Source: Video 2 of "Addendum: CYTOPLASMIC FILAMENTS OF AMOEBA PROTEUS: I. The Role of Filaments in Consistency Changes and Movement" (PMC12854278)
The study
The authors break open cold giant amoebas (Amoeba proteus), prepare cell-free extracts of their cytoplasm, and examine particle behaviour and filaments in these extracts by light and electron microscopy, in the cold and after warming with ATP.

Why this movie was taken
It documents the preparation steps. Text cards separate two scenes. Scene 1 (10 s): homogenate of cold cells under a coverslip, containing large sheets of plasma membrane suspended in cytoplasm. Scene 2 (20 s): the supernatant after centrifuging the cold homogenate at 1,000 g for 5 min to remove large membrane structures; it contains small organelles including mitochondria, called "particles". The caption mentions no added ATP. Phase contrast, no fluorescent markers, single grey panel. Filmed at 30 frames per second and played in real time. The scene 1 card gives a 100x objective and a frame width of about 24 µm (approximate); the scale of scene 2 is not confirmed here. Many file frames are repeats.

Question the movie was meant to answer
What do the cold homogenate and the supernatant look like, and what motion, if any, do the particles in them show?

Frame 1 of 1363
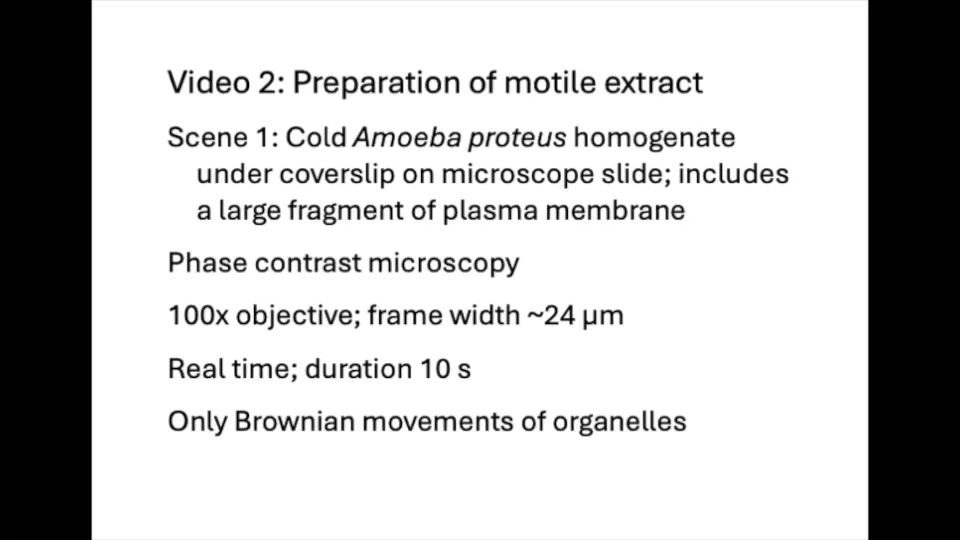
Amoeba proteus is a giant free-living cell that crawls by streaming its cytoplasm into advancing pseudopods. From other work, the streaming is thought to be driven by actin and myosin contracting at the cell surface, which raises the internal pressure and pushes cytoplasm toward places where the cortex is weak (PMC9986612); mitochondria, vesicles and crystals are carried along. Breaking the cell open removes its front, rear and sealed boundary, so one can ask how much of this machinery still works in loose cytoplasm.

Here the authors start with cold cells, homogenize them, and later spin out the large membranes. Cold probably holds the contractile system in check by slowing myosin's ATPase and limiting filament assembly, and no ATP is mentioned as added. The preparation is therefore a baseline for the later warming with ATP: organelles should jiggle by thermal collisions, with no sustained, directed travel.

No cytoplasm is visible yet. The opening card announces a cold homogenate containing a large plasma membrane fragment and states "Only Brownian movements of organelles". That is the authors' conclusion, still to be checked: random motion should make particles wander independently, whereas contraction or streaming would move neighbours together or along persistent paths.

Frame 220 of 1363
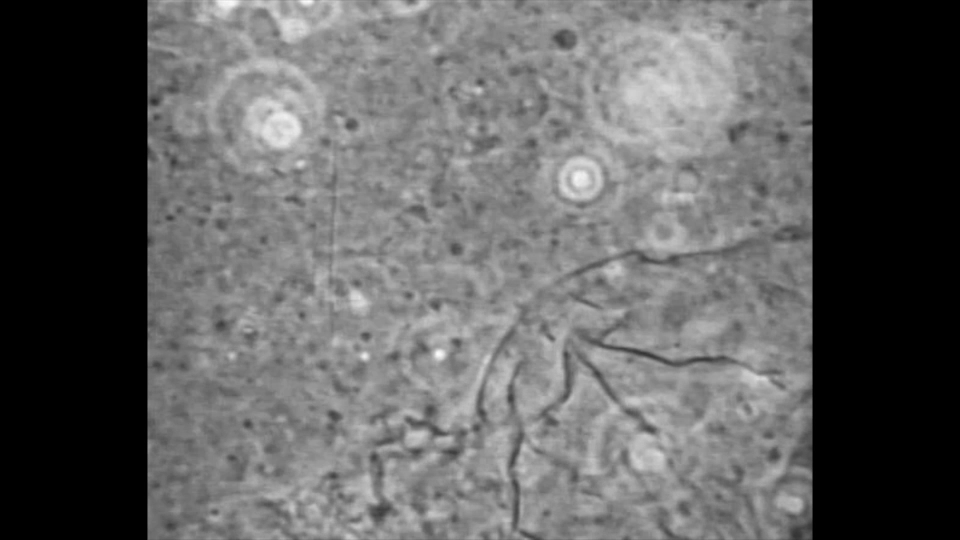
Homogenization has torn the amoeba open without reducing its surface to small pieces: a large plasma membrane sheet now lies among the released cytoplasm. Dark, branching lines several micrometres long, some converging on one point, are probably folds and edges of this sheet, where membrane seen edge-on is thick enough to show in phase contrast. They are far too coarse to be single actin filaments. From other work, the *A. proteus* membrane carries a thick glycocalyx outside and an actin cortex beneath, which may help such sheets survive shear.

Around the sheet, small dark granules, probably mitochondria and other organelles, are scattered singly. Larger pale round bodies are probably vacuoles or droplets, with rings where they lie out of focus. The granules show no obvious packing toward the membrane or alignment in tracks, as expected if the cold extract is not contracting. The converging folds could come from tearing or settling, so they are not evidence of pulling. One view cannot yet test the Brownian claim.

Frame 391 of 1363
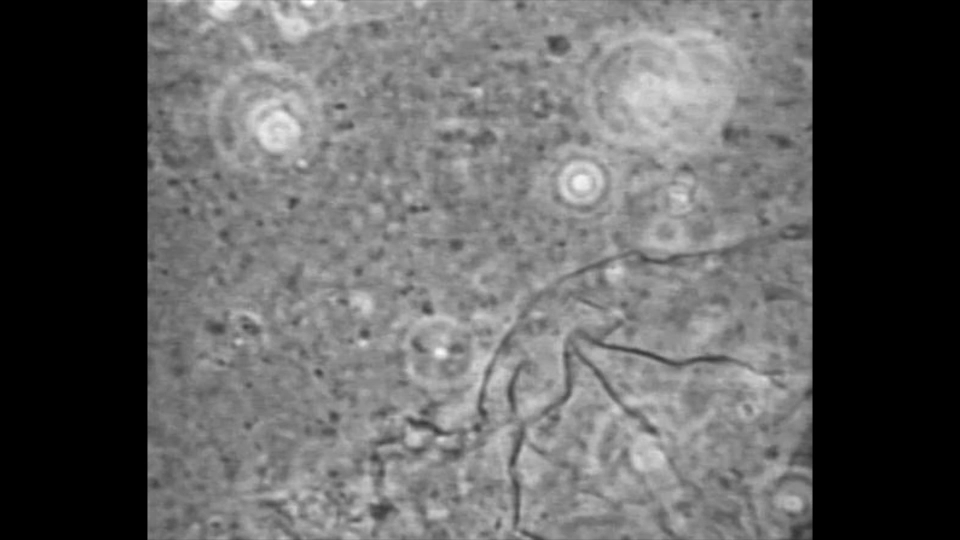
The cold homogenate stays mechanically quiet over these nearly 6 s. Small granules shift slightly and neighbouring groups change shape independently, with no common drift, no persistent paths and no gathering toward the membrane. A small body above the sheet turns step by step from a bar into a rounder outline while the nearby folds stay equally sharp, so it is probably tumbling rather than passing through a change of focus.

The sheet's folds keep their positions and spacing to within about 0.06 µm, so no visible contraction is pulling on them, which weakens any reading of their convergence as active tension.

On the card's approximate scale, granules away from the sheet wander about 0.13 µm in 1 s and only about 0.2 µm in 3 s, somewhat less than free diffusion would add with time. Free organelles of about half a micrometre in water would typically wander several micrometres over the whole interval. Some are therefore probably held in viscous or weakly gelled cytoplasm, or stuck to membrane or glass: limited thermal motion, rather than wholly free diffusion.

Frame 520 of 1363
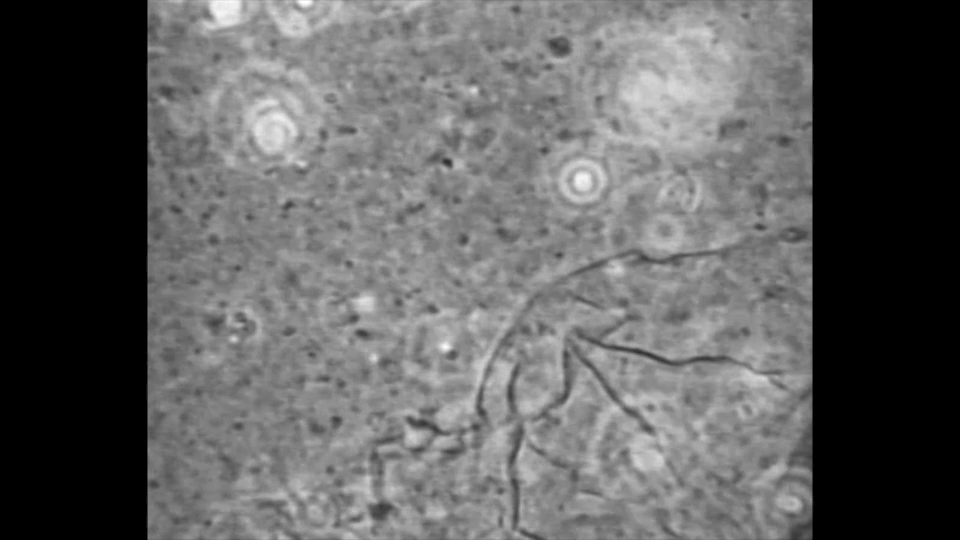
The homogenate remains passive for another 4.3 s: its organelles jiggle within small neighbourhoods, without streaming or gathering. Away from the sheet they again wander about 0.13 µm in 1 s and about 0.2 µm in 3 s on the approximate scale, and their spread grows more slowly than time. That looks like thermal motion with some hindrance, from a crowded or weakly gelled medium or from tethering; viscosity alone would slow organelles without making their spread level off.

The sheet's folds and their meeting point hold their arrangement and their sharpness, so any remaining actomyosin is not visibly deforming the membrane, and the focus has not changed enough to mimic or hide movement.

The small body above the sheet keeps reorganizing gradually, from stacked short bars into a pair of curved edges, while its ringed neighbour and the adjacent fold look the same. Continued tumbling of a thin or folded body explains this best, probably a membrane scrap or vesicle cluster, although its identity is a guess. A dark sharp speck in open cytoplasm at the very end is not an organelle arriving: it is absent a tenth of a second earlier, as expected for a blemish on the old film.

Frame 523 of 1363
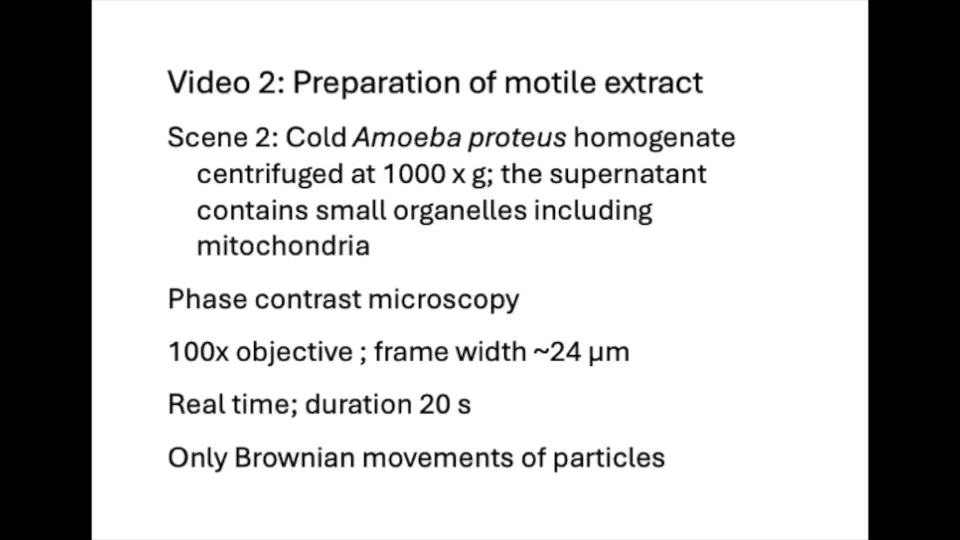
The preparation moves from whole homogenate to a partly purified extract, but no cytoplasm is visible yet: the card says the cold homogenate was centrifuged at 1,000 g and the supernatant kept. From other work, such a spin pellets large membrane sheets, nuclei and heavy inclusions, while most mitochondria, small vesicles and soluble proteins stay suspended. Actin and myosin that are not bound to the pelleted debris probably remain too, which would explain why the title calls this a "motile extract" although no directed motion is claimed here.

Removing the membrane sheets matters because any later movement with warmth and ATP could then not depend on large pieces of cell surface. It also helps with the confinement seen before: if organelles now wander farther, membrane or pelleted gel was probably holding them; if not, viscosity, residual gel or sticking to glass is likelier. The card again states "Only Brownian movements", still to be checked, and gives about 24 µm for the frame width.

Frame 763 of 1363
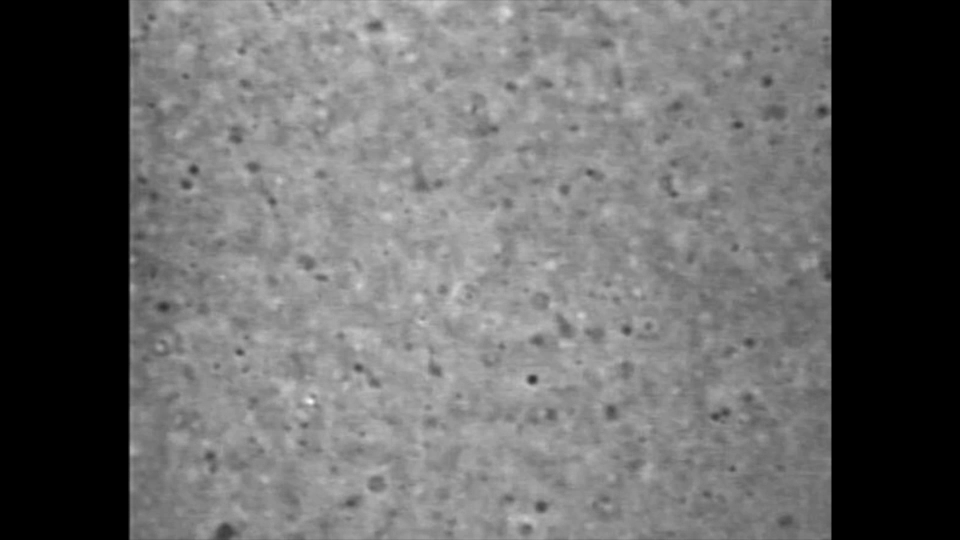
The spin has left a dispersed organelle suspension: no large membrane sheets or folds remain in this field, as expected if 1,000 g pelleted them. Dark granules lie throughout the supernatant, mostly singly, with some pairs and short rows that could be sticking together or simply overlapping in depth. A few pale ringed bodies probably are small vesicles or out-of-focus organelles.

If the card's 24 µm width is right, many dark granules measure only about 0.3–0.5 µm, close to the smallest spot a light microscope can show, so their true size could be smaller. The card says mitochondria are among them. From other work, *A. proteus* mitochondria after fixation come in a dense, elongated form and a paler form (PMC2010200), so compact dark granules could be dense mitochondria seen end-on or other organelles; shape alone does not decide.

The granules form no dense aggregates or aligned tracks, so nothing here shows that contraction has gathered the cytoplasm. Actin could still be present, since single filaments are too thin to see by phase contrast. This is the first view of the supernatant, so it cannot yet test Brownian motion or whether removing the sheets freed the organelles.

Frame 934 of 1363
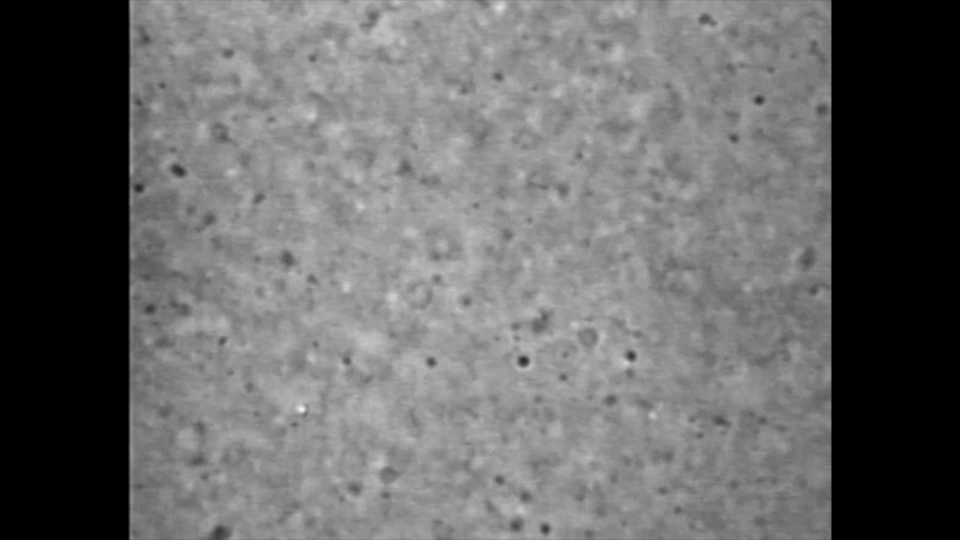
The organelles now wander independently through the cold supernatant, as thermal motion predicts. Over 5.7 s the darkest central granule moves about 0.7 µm one way while its neighbour moves about 0.8 µm in nearly the opposite direction, on the approximate scale, with no shared track or contracting mass between them. An irregular cluster nearby turns and changes outline, while other granules sharpen or fade, probably as they move through the focal plane. Two granules on the left come together into one elongated body, which could be sticking or only overlap in depth.

The organelles also share a drift of about 0.3 µm over the interval, with no clear difference between regions; it does not resemble streaming. Once that is set aside they spread about 0.16 µm in 1 s and 0.3 µm in 3 s, in proportion to time as ordinary diffusion requires.

These excursions are larger than in the homogenate, and the levelling-off seen there is gone, which suggests removing membranes and pelleted gel relieved some confinement. They remain far below free diffusion in water. Because the spread keeps growing with time, high viscosity or crowding explains the slowness better than an elastic gel or sticking to glass, unless the scale is wrong.

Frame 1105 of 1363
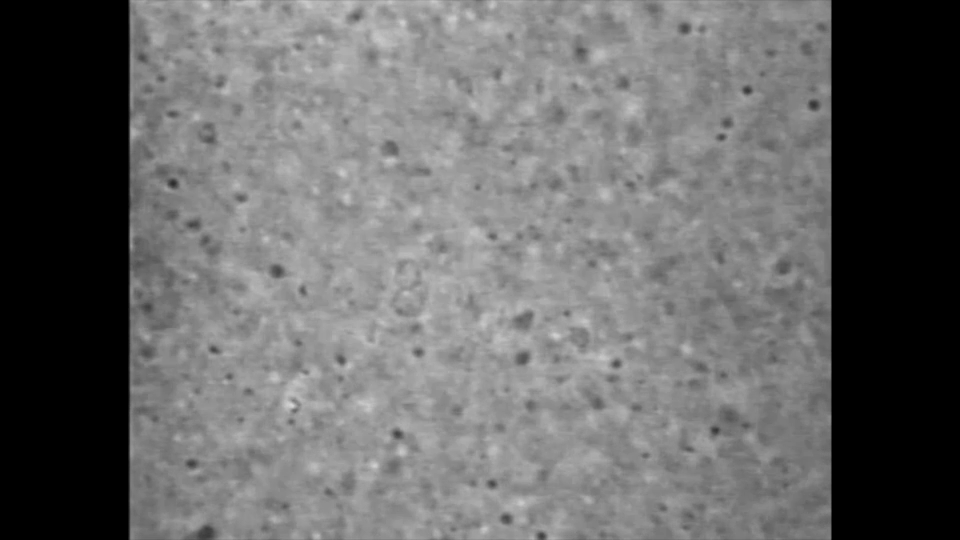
The cold supernatant still shows thermal jiggling plus a weak common drift, and no contraction. The organelles share a shift of roughly 0.35 µm over 5.7 s, while the dark central granule ends almost where it began and its neighbour moves about 0.6 µm. Once the drift is set aside, organelles spread about 0.15 µm in 1 s and 0.25 µm in 3 s, nearly in proportion to time. They are thus still somewhat freer than in the homogenate, as expected for slow diffusion in a viscous liquid rather than tethering.

The elongated body at the left edge separates again into two granules, which stay neighbours and change orientation for about 3 s before one fades and a single compact granule remains. That favours overlap in depth, with one organelle leaving the focal plane, over lasting adhesion, although brief contact cannot be excluded. The ringed vesicle moves roughly 0.75 µm, and late in the interval a second ring becomes distinct beside it. The second vesicle probably diffused into focus; nothing shows budding or fusion.

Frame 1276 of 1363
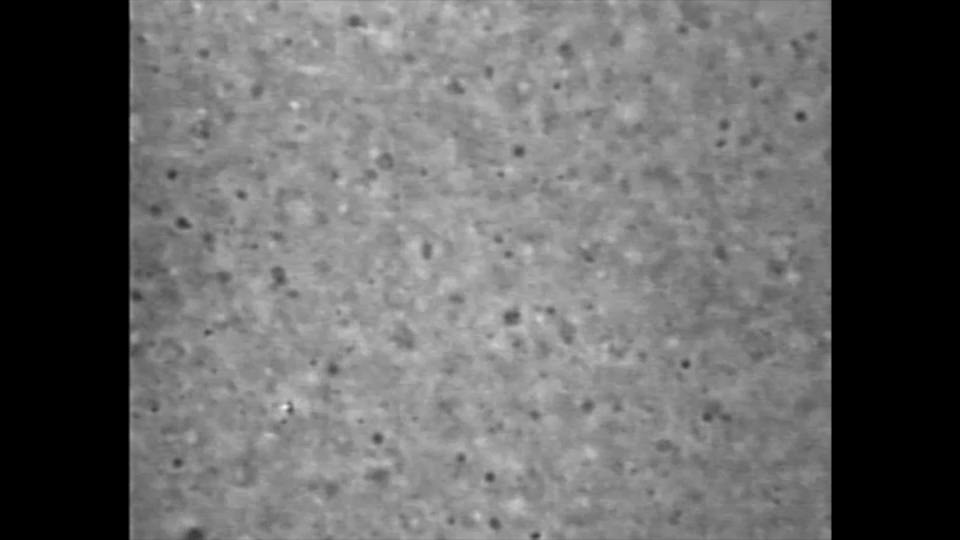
The cold supernatant remains a passive suspension, with no contraction or streaming developing over a further 5.7 s. Many organelles drift weakly the same way, by roughly 0.2–0.5 µm on the approximate scale, but others hardly move, and neighbours separate in direction: a lower granule travels about 0.7 µm sideways while one at the far left shifts about 0.3 µm nearly at right angles. Thermal motion with slight fluid or stage drift explains this best; myosin pulling on a connected actin network should draw neighbours together.

The paired ringed vesicles fade together in the first half of the interval, as does the dark granule near the centre, while the irregular body beside it turns compact and dark, and new sharp granules appear elsewhere. Organelles crossing the thin focal plane, perhaps with a small focus change, account for this without lysis or fusion.

Quiet motion does not mean the contractile proteins are absent. They may be unassembled or inactive in the cold, which only warming with ATP would test.

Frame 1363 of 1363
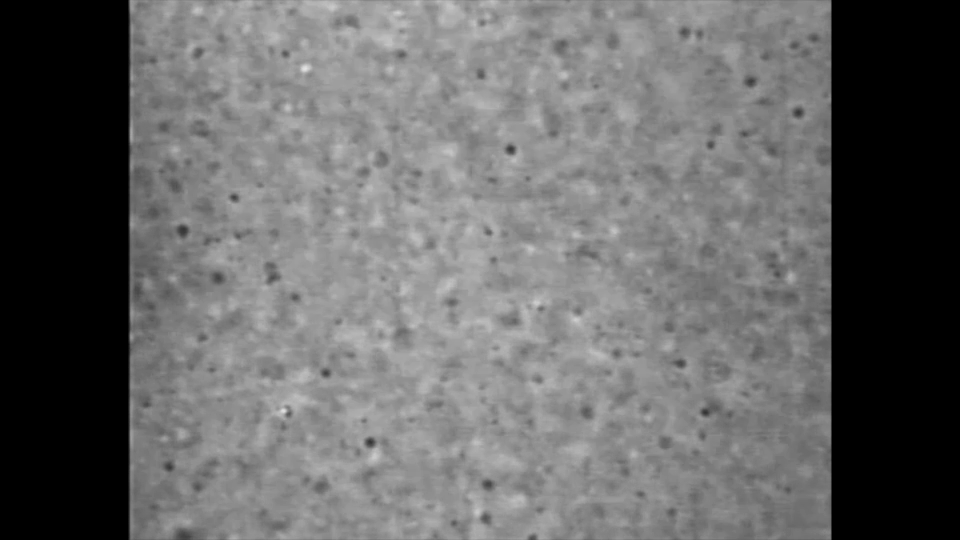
The cold supernatant ends as it began, a passive suspension of organelles. Over these last 2.9 s the granules share a sideways drift of only about 0.15 µm on the approximate scale, with no detectable shear or convergence across the field. The remaining individual displacements are mostly about 0.1–0.3 µm, with no gathering, streaming or sustained tracks.

The dark central granule fades early and the elongated body above it disappears, while a round granule higher up sharpens and others come into focus near the field edges, consistent with organelles wandering through the focal plane. Granules that can be followed are the ones that stay in focus, which favours slow ones, but the flicker of the whole field gives similarly slow motion, so this does not seem to hide a large fast population.

The "only Brownian" label is well supported. Across the supernatant scene, organelles' successive steps are uncorrelated and their spread grows in proportion to time, which directed transport would not give; very small or faint particles could still escape notice. The supernatant therefore gives a quiet baseline; whether it retains working actomyosin needs the warming and ATP test.

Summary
In a living amoeba, actin and myosin use ATP to stream cytoplasm into advancing pseudopods. This preparation breaks that organization open in the cold. In the homogenate (about 7–17 s), a plasma membrane sheet many micrometres across kept its converging folds, while granules away from it wandered only about 0.2 µm in 3 s, without streaming or gathering. After a text card, the 1,000 g supernatant (about 25–45 s) showed no large sheet in the filmed field, only dispersed granules, ringed vesicles and an occasional bright, refractile body. Granules jiggled, changed neighbours and passed through focus, spreading about 0.14 µm in 1 s and 0.25 µm in 3 s. They also shared a slow drift, about 1 µm over 20 s if the frame is 24 µm wide, more likely from fluid or stage movement than from contraction. Neither preparation developed aggregates, aligned tracks or contraction. Cold and possibly low or diluted ATP may keep actomyosin unassembled or inactive, but the movie shows no filaments and cannot separate these causes.

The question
The movie clearly answers what the preparations look like. The homogenate contains a large folded membrane sheet, vacuole-like bodies and scattered granules (frames 220–520); the supernatant is a fairly even organelle suspension without large sheets (frames 763–1363). It also largely answers the motion question. With drift removed, granules in the supernatant take uncorrelated steps and their mean-square spread grows in proportion to time, as Brownian motion requires. In the homogenate the spread levels off slightly, as if some organelles were hindered. By contrast, in the paper's Video 3, extract warmed to 22 °C with 2 mM ATP moves particles about 1 µm in 1 s along persistent paths, so the same measurement does detect active motion. Distances depend on the unconfirmed scale, and very faint or fast particles could be missed.

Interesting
First, the supernatant's granules diffuse freely in form but very slowly, at about 0.005 µm² per second, over a hundred times slower than 0.3 µm particles in cold water. None of the well-followed granules looked stuck, so high viscosity or crowding is likelier than gel or glass. I am fairly confident of the linear spread, but not of the viscosity: a frame three times wider would cut the estimate about 27-fold. Inert beads of known size and a filmed stage micrometer would test this.

Second, granules in the homogenate spread less than in the supernatant, about 0.2 against 0.25 µm in 3 s, and the membrane sheet's folds held within about 0.06 µm for 10 s (frames 220–520). Retained cortex or gel may stiffen the sheet and hinder its surroundings, or sheet and granules may be stuck to glass. One field of each makes this tentative. Labelling actin, gentle flow and cortex extraction would test it.

Third, a bright body in the lower left of the supernatant stayed near focus for 20 s and drifted about 0.8 µm with many dark granules (frames 763, 1105, 1363). It may be a small crystal, a known *A. proteus* inclusion. The identity is a guess; polarized light would test it. Glass-fixed markers would show whether stage movement caused the drift.

